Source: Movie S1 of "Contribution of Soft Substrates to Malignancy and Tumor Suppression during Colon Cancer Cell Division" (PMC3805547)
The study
The authors seed human SW480 colorectal adenocarcinoma cells, collected in mitosis by mechanical shake-off, on glass or on polyelectrolyte multilayer films of different stiffness, and follow them by live-cell imaging.

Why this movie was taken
It is the softest condition of the series, the E0 film: a (PLL/HA)24 film with no stiffening PSS/PAH cap, apparent elastic modulus about 0 kPa. Companion movies show films of about 20 and 50 kPa and glass. DNA was stained with Hoechst before shake-off. The frames have two side-by-side panels of the same field: on the left a grey transmitted-light image (phase contrast, according to the methods), on the right fluorescence in grey, which from the methods should be the Hoechst DNA signal; the panels themselves are not labelled. Images were taken every 5 min for about 2 h 30 with a 40x objective; the printed clock is in h:min, from 00:00 to 02:25 in the first and last usable frames. No scale bar is visible.

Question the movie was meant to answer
What happens to a mitotic SW480 cell and its DNA over this period on this substrate?

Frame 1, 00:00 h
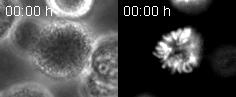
This SW480 cell is in mitosis, with its chromosomes condensed and arranged as a rosette: the Hoechst-stained arms point outward around a DNA-poor centre. That is the pattern expected in prometaphase or early metaphase when a bipolar spindle is viewed roughly end-on, its microtubules filling the middle and the arms pushed outward. One side of the ring is blurred, so it is probably tilted out of focus. A monopolar or multipolar spindle could also give a ring, and with the spindle unlabelled this frame cannot exclude either.

Normally, kinetochores attach sister chromatids to opposite poles, the checkpoint holds anaphase until attachment is complete, and an actomyosin ring then cleaves the cell between the separated sets. In other adherent cells, retraction fibres and cortical tension help the cell round up and orient its spindle parallel to the substrate. The nearly fluid PLL/HA film should offer little for adhesions to pull against, so the experiment asks whether segregation and cleavage still work without that support.

The cell body is broadly rounded but carries a smooth, DNA-free protrusion on one flank, probably a bleb where the cortex is weak, although a small adjoining cell or fragment is possible. No sister separation or furrow is visible yet.

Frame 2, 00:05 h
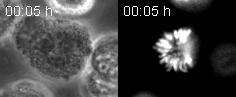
The whole cell changes state within these five minutes. Its bright refractile rim and dark centre give way to an even, coarsely granular cytoplasm, while the neighbour beside it keeps the same texture, so a general change of focus cannot account for much of this. The cell has either flattened abruptly or, more likely, begun to lose dense cytoplasm through a leaky membrane; nothing here reports membrane integrity, so that is a guess.

The smooth protrusion has merged into the body: its notch is gone, granules now fill that flank, and one continuous outline surrounds an elongated cell. This favours a bleb over a separate neighbour. The far edge has hardly retreated, so the bleb was absorbed rather than retracted, as would happen if the cortex at its neck gave way.

The chromosomes stay before anaphase. The rosette draws in by about 8% and turns slightly, with its arms keeping their order and no sister sets moving apart. Spindle forces could still be gathering chromosomes, but so even a shrinkage could also be passive. No furrow has formed.

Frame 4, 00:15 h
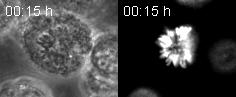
The cell keeps losing optical density. Its interior was about as dark as the open film at 00:05; by 00:15 it is clearly brighter than the film, and single chromosomes now show in transmitted light. A rounded neighbour loses most of its bright halo as well, but later, between 00:10 and 00:15. Cells changing one after another fits events in each cell better than a shared refocus. Leakage through damaged membranes is the likeliest cause: in other human cells, chemically induced necrosis releases cell contents within about 15 minutes [PMC12384366]. Flattening onto the film remains possible.

The flank that absorbed the bleb draws inward, mostly in the first five minutes, leaving the cell shorter and rounder. Actomyosin contraction could do this, and so could loss of volume.

The chromosomes remain before anaphase in almost the same arrangement. The arms, the looped chromosomes at the rim and the radial cleft can all be followed, and the ring tightens only by about 4%. A spindle held by its checkpoint would be compatible, but 15 minutes is not yet evidence of arrest. No cleavage furrow forms.

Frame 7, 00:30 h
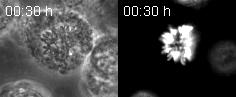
The cell stays in mitosis without starting anaphase, and its contents now contract together. The rosette narrows by a further 6%, turning slightly, while its paired arms, looped chromosome and radial cleft keep the same neighbours. The granular texture around it contracts too, and the margin facing the open film creeps inward throughout. Spindle forces alone should not draw in cytoplasm and chromosomes together, so a general condensation of the cell's contents seems more likely. No sisters separate.

The lack of rearrangement is itself informative. In many dividing cells, attached chromosomes oscillate and their arms shift within minutes, although an end-on view would hide movement along the spindle axis. Here even the cytoplasmic granules can increasingly be matched from one five-minute frame to the next. That points to a failing or already dead cell more than to a checkpoint-held spindle. Light damage to Hoechst-stained cells, shake-off stress and weak support from the film are all possible causes, which this cell alone cannot separate.

The interior still brightens and chromosome texture strengthens while the neighbour beside it stays equally sharp, so focus is not the main reason. No new bleb or furrow forms.

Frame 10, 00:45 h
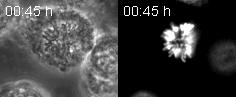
The cell is still stalled before anaphase. Its chromosomes hold their arrangement while the rosette contracts by another 3%, and the surrounding cytoplasm contracts with it as the free margin keeps creeping inward. The same arms, clefts and DNA-poor centre can be matched across these 15 minutes, so the cell contents behave as one slowly tightening body. The rosette's Hoechst signal weakens, which makes the gaps between arms clearer because its brightest parts were saturated. One neighbouring nucleus dims but another brightens, so uniform bleaching does not explain this; focus or dye redistribution may contribute. It is not good evidence of decondensation.

After 45 minutes, plus an unknown time in mitosis before filming, delay is a reasonable reading. A checkpoint-held cell with a dynamic spindle would usually reshuffle some arms and stir its granules. In the companion movie on glass, a dividing SW480 cell's texture changes strongly between five-minute frames, whereas here it barely does. This points to a failing or dead cell. There is no nuclear reformation, as mitotic exit without division would bring, and no chromatin fragmentation typical of apoptosis. The cortex makes no furrow or new large bleb.

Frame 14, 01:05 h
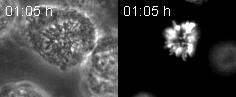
The cell still has not entered anaphase after more than an hour of filming, and the contraction of its chromosome mass has stopped. The rosette keeps its size, with the same arms and clefts around the DNA-poor centre and no sister separation. One flank of the rosette softens while the opposite, previously blurred flank gains detail, so a slight tilt of the whole mass explains this better than chromosomes changing places.

The margin facing the open film still creeps slowly inward, so the cell body is losing a little area. This is smooth and slow, unlike active blebbing or a furrow, and a small knob on that margin stays in place for all 20 minutes. Coarse features in the cell body persist too.

Live mitotic cells keep their surface and organelles moving, so immobile granules together with immobile chromosomes strengthen the case for a cell that is dying or dead over a checkpoint hold alone. Intact chromatin does not argue against that, since death without apoptosis can leave it unfragmented. Membrane integrity is not reported here, so death is not proven, and light damage remains as plausible a cause as weak adhesion.

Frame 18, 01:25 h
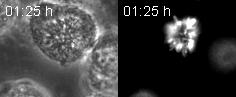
The cell is still stuck before anaphase after 85 minutes of filming. HeLa cells take roughly 34 minutes from nuclear envelope breakdown to anaphase [PMC3149067], so this is far beyond an ordinary delay, cause unknown. The projecting arm, the looped chromosome and the clefts keep their places around the DNA-poor centre, and no sisters part. The flank of the rosette that had begun to soften blurs further, while the opposite flank stays distinct. Continued tilting of the whole chromosome mass out of the focal plane explains this better than local decondensation, and it means the mass still moves, but only as one piece.

The flank facing the open film continues to edge inward, more slowly than before, and the outline becomes rounder. Settling or condensation of a dying cell would do this, as could residual cortical tension or loosening attachment. The small knob and many coarse granules persist, so internal activity still looks very low. The cell neither furrows nor blebs, and its chromatin does not fragment, so it shows neither division nor apoptosis; non-apoptotic death remains likely but unproven.

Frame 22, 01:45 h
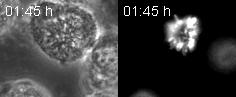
The cell remains stalled before anaphase at 105 minutes, and nothing in its division machinery visibly advances. The projecting arm, the looped chromosome and the rim clusters keep their places. So do the fine chromatin strands reaching into the DNA-poor centre, where spindle microtubules would be expected to push and pull most directly. The rosette keeps its size, and only its already blurred flank loses a little more detail.

The cortex is nearly as still. The inward creep of the free flank slows further, and the small knob only becomes a little less distinct, so the earlier rounding does not look like the start of sustained contraction. The coarse granules also hold their positions over the whole 20 minutes, far more faithfully than in the dividing cells of the companion movies.

Motionless chromosomes, granules and surface together favour a dying or dead cell over a checkpoint hold, which would leave the cytoplasm active. Without chromatin fragmentation or nuclear reformation, neither apoptosis nor mitotic exit is shown, and soft substrate, shake-off stress and light damage remain unseparated as causes.

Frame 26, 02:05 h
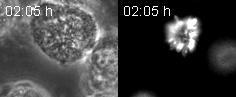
The cell is still stalled before anaphase at 125 minutes, with no visible progress. Its chromosomes keep the same places, down to the projecting arm, the looped chromosome and the fine strands in the DNA-poor centre. The cortex forms no furrow or bleb, the free margin has stopped creeping inward, and the granules can be matched one by one across the interval, so even organelle movement is absent at this resolution.

The length of the stall adds a little. In human cells held at metaphase with working spindles, sustained microtubule pulling can part some sister chromatids and scatter chromosomes, and damping microtubule dynamics reduces this [PMC3149067]. This rosette shows no scattering, which fits weak or absent spindle pulling, but two hours may be too short and an end-on view would hide separation along the axis. The lack of nuclear reformation says less, because slippage out of mitosis often takes many hours. A dying or dead cell remains my best reading, with its cause and its death both undemonstrated.

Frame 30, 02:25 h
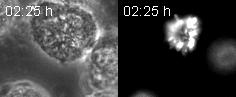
The cell ends the recording as it has been for most of it, stalled before anaphase. Over these last 20 minutes the projecting arm, the looped chromosome and the central strands stay put apart from slight flicker in sharpness, and the cortex forms no furrow or bleb.

Over the whole movie, then, this cell neither segregates its DNA nor divides in 145 minutes. Its decisive change came first: within 15 minutes it absorbed its bleb, lost its refractile rim and became optically thin. Its chromosomes and cytoplasm then tightened together until about 00:45, the free margin crept in until about 01:45, and chromosomes and granules all but stopped rearranging. Loss of membrane integrity at the start, with death before anaphase, would explain all of this more simply than a checkpoint hold, though no viability marker confirms it.

In the companion movies, Hoechst-stained SW480 cells on glass and on the two stiffer films do separate their DNA. The stain and imaging therefore do not always block division, but with one cell per movie and unknown light doses, neither softness nor light or shake-off damage can be singled out.

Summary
In a dividing cell, spindle microtubules align condensed chromosomes, sisters separate once attachment satisfies the checkpoint, and an actomyosin ring cleaves the cell. Adhesion and cortical tension support shape and spindle orientation. This SW480 cell starts in prometaphase or metaphase, its Hoechst-stained chromosomes in a rosette around a DNA-poor centre, consistent with a spindle viewed roughly end-on. By 00:05 its smooth protrusion, probably a bleb, has merged into the body and its refractile rim is gone; by 00:15 the interior has turned optically thin and that flank has drawn in. The rosette then narrows smoothly, to about four fifths of its starting width by 00:45, and stays that size, its arms keeping their neighbours throughout. The free margin creeps inward, ever more slowly, until about 01:45, while the rosette tilts slightly as one piece. At 02:25 the cell has neither separated sisters nor furrowed or reformed a nucleus. Its granules become as immobile as its chromosomes, so the cell has probably died without apoptosis early in the movie, rather than being held by the checkpoint alone; neither death nor its cause is shown directly.

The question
The movie answers clearly what becomes of this cell's DNA in projection: it stays condensed in one rosette, with no visible segregation or cleavage in 145 minutes. The frames at 00:00, 00:15, 00:45 and 02:25 show this, and 01:45 and 02:25 are almost identical. An end-on view could hide slight axial separation, but hardly a completed anaphase, and no furrow follows. The movie answers only partly what state the cell is in: frozen granules favour death over arrest, but no marker reports viability. It does not answer whether softness is the cause. In the companion movies, cells on glass and on the 20 and 50 kPa films do segregate their DNA, most of them within the first 25 minutes, so staining and imaging do not always prevent it. One cell per movie, with unknown light doses, still cannot isolate stiffness.

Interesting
1. The bleb disappears, the cell loses its refractile rim and becomes optically thin, and a rounded neighbour loses its bright halo, all between 00:00 and 00:15 but not at the same moment. Another neighbour keeps its texture. Both changing cells may have lost membrane integrity, which would make the inward drift of the margin passive rather than contractile. Moderate confidence, because flattening onto the film could contribute. Test: propidium iodide or annexin V, with z-stacks.

2. The rosette narrows by about a fifth by 00:45 without its arms changing neighbours, and the surrounding cytoplasm contracts too. Chromatin may be compacting with the rest of the cell, perhaps from energy depletion, which compacts mitotic chromosomes in HeLa cells [PMC3694102]. Good confidence in the narrowing, though tilt contributes; low in the cause. Test: three-dimensional H2B imaging with an ATP sensor.

3. The DNA-poor centre persists although the arms barely move. A static spindle, or a collapsed one leaving chromosomes in place, could explain this. Low confidence in either. Test: live tubulin and centrosome labels, an Mps1 inhibitor to bypass the checkpoint, and reduced-light or no-Hoechst controls on each substrate.

